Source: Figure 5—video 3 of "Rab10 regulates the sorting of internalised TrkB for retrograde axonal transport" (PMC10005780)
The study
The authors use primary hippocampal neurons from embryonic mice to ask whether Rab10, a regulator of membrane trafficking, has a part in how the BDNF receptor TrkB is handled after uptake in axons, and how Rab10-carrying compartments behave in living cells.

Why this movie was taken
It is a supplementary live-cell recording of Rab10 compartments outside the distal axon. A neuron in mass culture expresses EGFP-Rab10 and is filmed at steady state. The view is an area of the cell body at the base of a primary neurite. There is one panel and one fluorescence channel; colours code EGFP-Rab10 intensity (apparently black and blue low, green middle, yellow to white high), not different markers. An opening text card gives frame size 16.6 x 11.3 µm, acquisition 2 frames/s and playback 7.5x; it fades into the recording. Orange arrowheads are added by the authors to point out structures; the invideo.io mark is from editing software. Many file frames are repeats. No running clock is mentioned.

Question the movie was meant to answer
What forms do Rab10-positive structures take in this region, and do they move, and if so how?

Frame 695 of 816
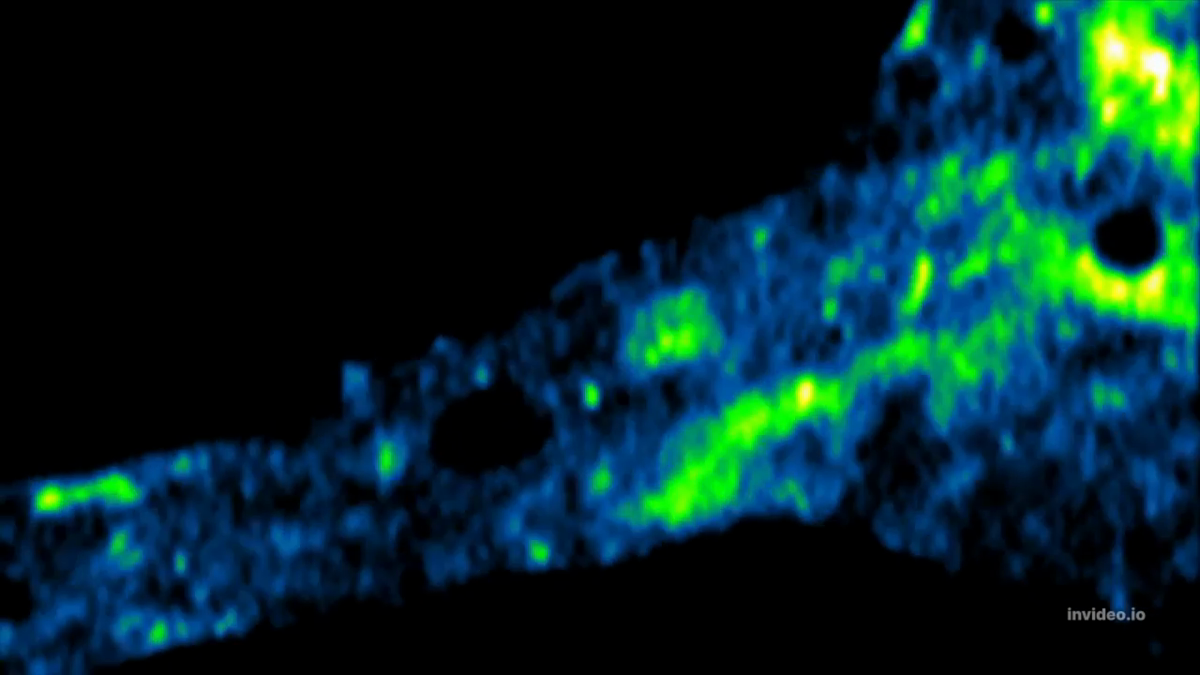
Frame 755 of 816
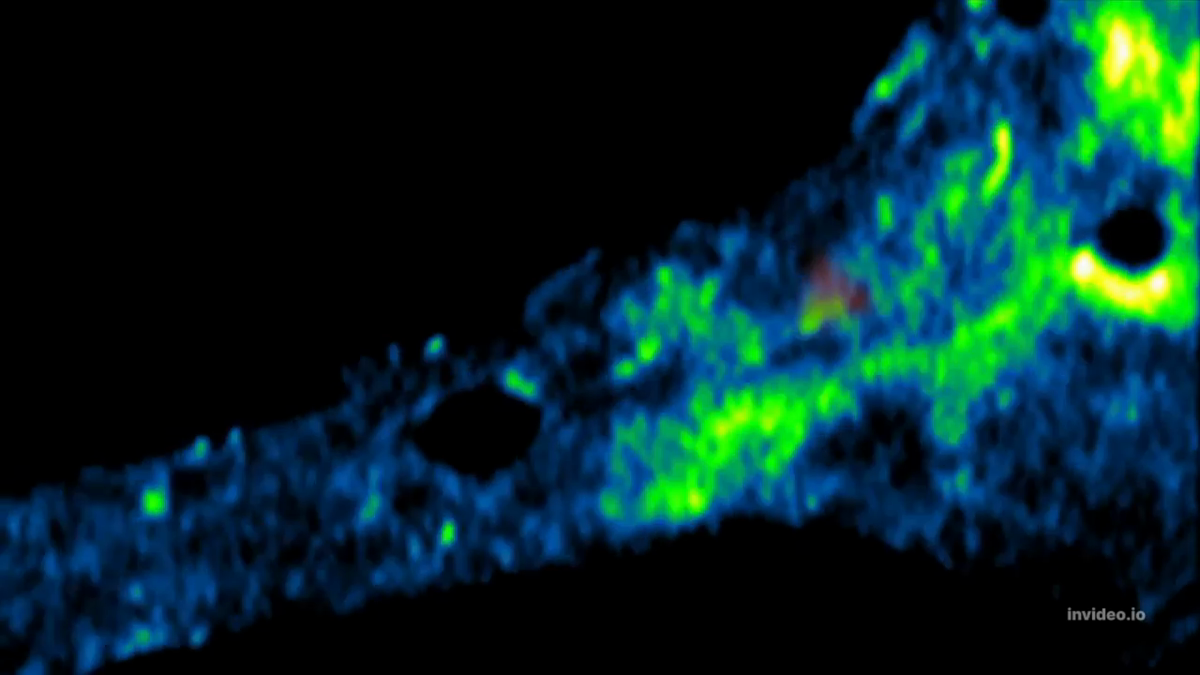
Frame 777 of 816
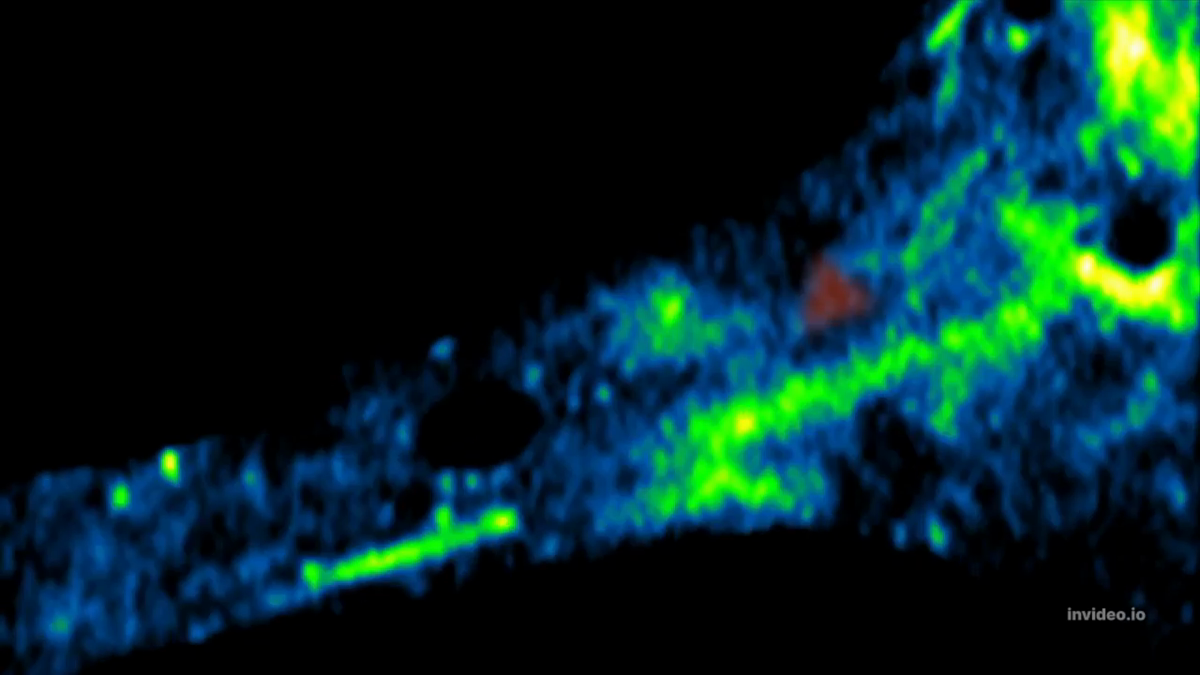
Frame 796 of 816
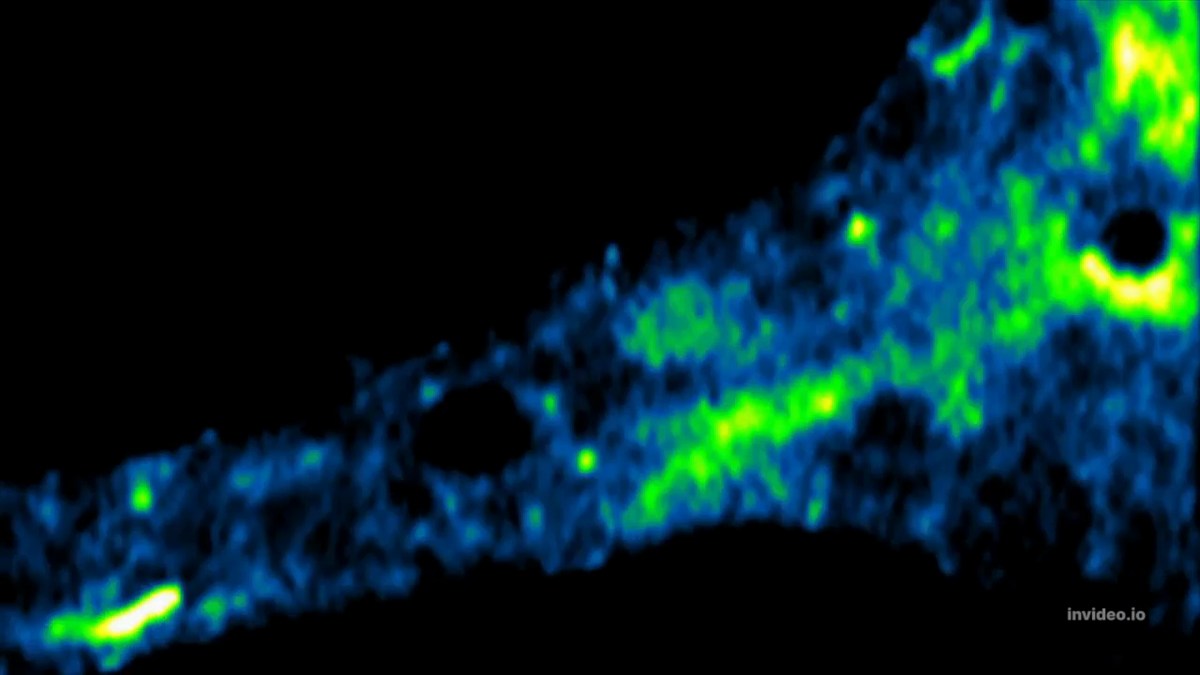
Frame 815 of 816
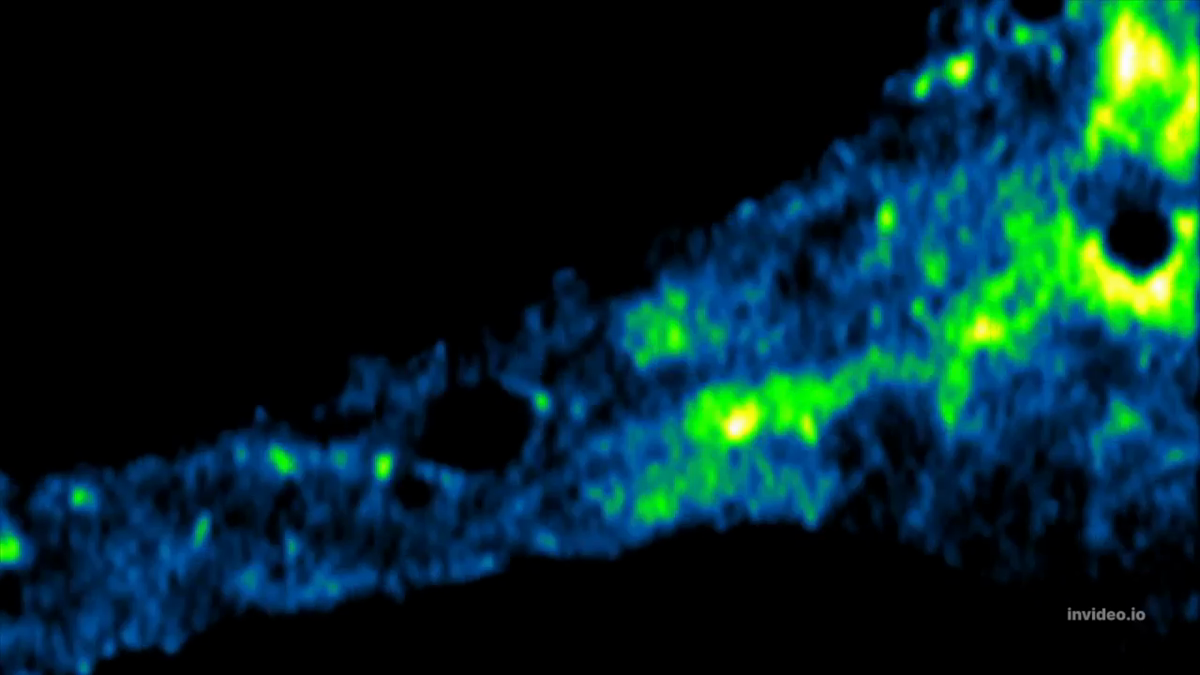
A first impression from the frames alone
The long tubule becomes much brighter as it slows, ending with a bright thick rear and a dimmer thin front. Seen: the tubule is modest in brightness at 774–777, near the top of the intensity scale along its length at 788, and at 796 has a bright thick rear with a weaker front. Its length falls only from about 3 to about 2 µm, so the gain looks larger than simple shortening of a fixed amount of Rab10 would give. Inference: the rear may catch up and fold back alongside the front, the tube may widen as tension falls, more Rab10 may be recruited, or focus may improve. The front-rear difference supports a folded or widened rear over a uniform focus change.

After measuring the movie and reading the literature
Moving tubule dims, brightens, then vanishes in place
One long Rab10-coated membrane tube heading out of a nerve cell body looked dim, then bright, then disappeared end-first near one spot, and it most likely moved up and down through the thin slice the microscope sees rather than folding or gaining protein.

This concerns one tubule in one cell. The test that would settle the cause, a z-series or a second label, does not exist for it, and no other movie opened shows tubules.

A long Rab10-positive tubule leaves the Golgi-like region and runs outwards along the lower edge of the neurite. The first reader saw it brighten as it slowed and suggested that its rear folded over its front. The brightening is there: background-subtracted signal rises from 102-116 units at 773-775 to 181 at 787, 1.65-1.94-fold under four colour tables, while cytosol, Golgi region and soma stay level.

The wider record changes the meaning. The tubule was already bright at 761-769, with 156 units at 769, so the rise is largely recovery from a dip. From 789 signal falls, 174 to 132 to 85 to 42 units by 801, and the tubule disappears within the field. The rear is no wider than the front. Fold or recoil should conserve signal; instead the bright segment shrinks from 162 to 70 px while the border with the dim front stays near x = 83-107 px and the rear advances past 2 µm. At lower thresholds that border drifts more, to 54-62 px.

I infer a path that varies in height, so that the tube drops partly out of the optical section, returns and leaves again: about 60%. Image position predicts its brightness better than time or place along the tube (43%, against 5-22%). Before it arrived, the lane was already dimmer where the tubule later dimmed (Spearman 0.80 and 0.73, 14 bins), although neighbouring bins are so alike that shifting by one gives the same value.

Several measurements go against this. One x-position brightens with time; width does not broaden in the dip; loss is as linear in time as in position. Rab10 gain and loss, or an emptying site, therefore remain possible. A second tubule parked on the upper margin kept 47-61 units without brightening, so slowing does not brighten tubules as a rule: 1 of 2.

The paper says only that Rab10 tubules move in different directions and into proximal neurites. Figures 4, 5, 5-supplement 1 and 8 do not show this event. The nearest opened paper describes short-lived Rab10 tubules in macrophages. What is left is one tubule's brightness course, most likely an imaging effect and of low interest.

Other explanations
Rear catches up and folds or recoils (first reader's favourite): about 8%. For: rear advances while the dim front stalls near x = 40-65 px. Against: folding predicts conserved signal and a growing bright overlap. Signal falls by half from 789 to 799, the bright part shrinks from 162 to 70 px, the rear is no wider, and most brightening preceded shortening. Clipping lowers late totals a little.

Rab10 recruitment, then loss: about 14%. For: 1.65-1.94-fold rise with steady cytosol and Golgi region; brightening at x = 300 px; no broadening in the dip. Against: bright before the dip; loss is from one end near one image position.

Fixed delivery or disassembly site: about 10%. For: stalled front, end-first loss. Against: only small dim remnants stay and no spread of signal is seen. Not excluded.

Whole-field focus or display change: about 3%. Against: cytosol 24-34, Golgi region 114-126, soma 126-135 with no step over 771-797. The nearby spot does rise briefly (188 at 781, 230 at 783, 168 at 791), which goes slightly for it.

Motion blur or sampling: about 5%. For: speed and signal anticorrelate. Against: blur should conserve the integral, and the second tubule kept steady signal when parked.

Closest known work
Nearest opened besides the source: PMC8203412 (passages only). EGFP/mCherry-Rab10 tubules in live RAW264 macrophages extend towards the cell centre; Rab10 compartments disappear within minutes. Same: dynamic, short-lived Rab10 tubules. Differs: cell type, inward direction, no dim-bright-gone course in those passages.

PMC10005780 (source, opened): same movie; reports that tubules move. Left over here is only the brightness course of one tubule.

PMC7873188 (opened, passages): GFP::RAB-3 vesicles pause at microtubule ends in C. elegans axons; relevant to a stalled front, not to tubules.

PMC4021352 (opened, passages): motors control motility and shape of ER-to-Golgi carriers, and motor tension is discussed for membrane scission; no Rab10, no brightness course in those passages.

PMC4637876 (not opened, abstract opening only): fast tubules that advance, retreat, break and fuse in fibroblasts.

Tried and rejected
Whole-field focus or display change: field regions steady. Repeated frames: none in 741-815, some earlier. Colour table choice: rise persists with four tables. Concentration by shortening: length and signal do not trade off. Rear position against time for the loss: no discrimination (r 0.97 both). A sharply fixed border: weakened, depends on threshold. A second bright tubule on the same lane: none found by kymograph or by segmentation of elongated objects. A general rule that stalling brightens tubules: not seen in the second tubule. Prior lane brightness as a depth proxy: agrees, but its circular-shift null is weak.

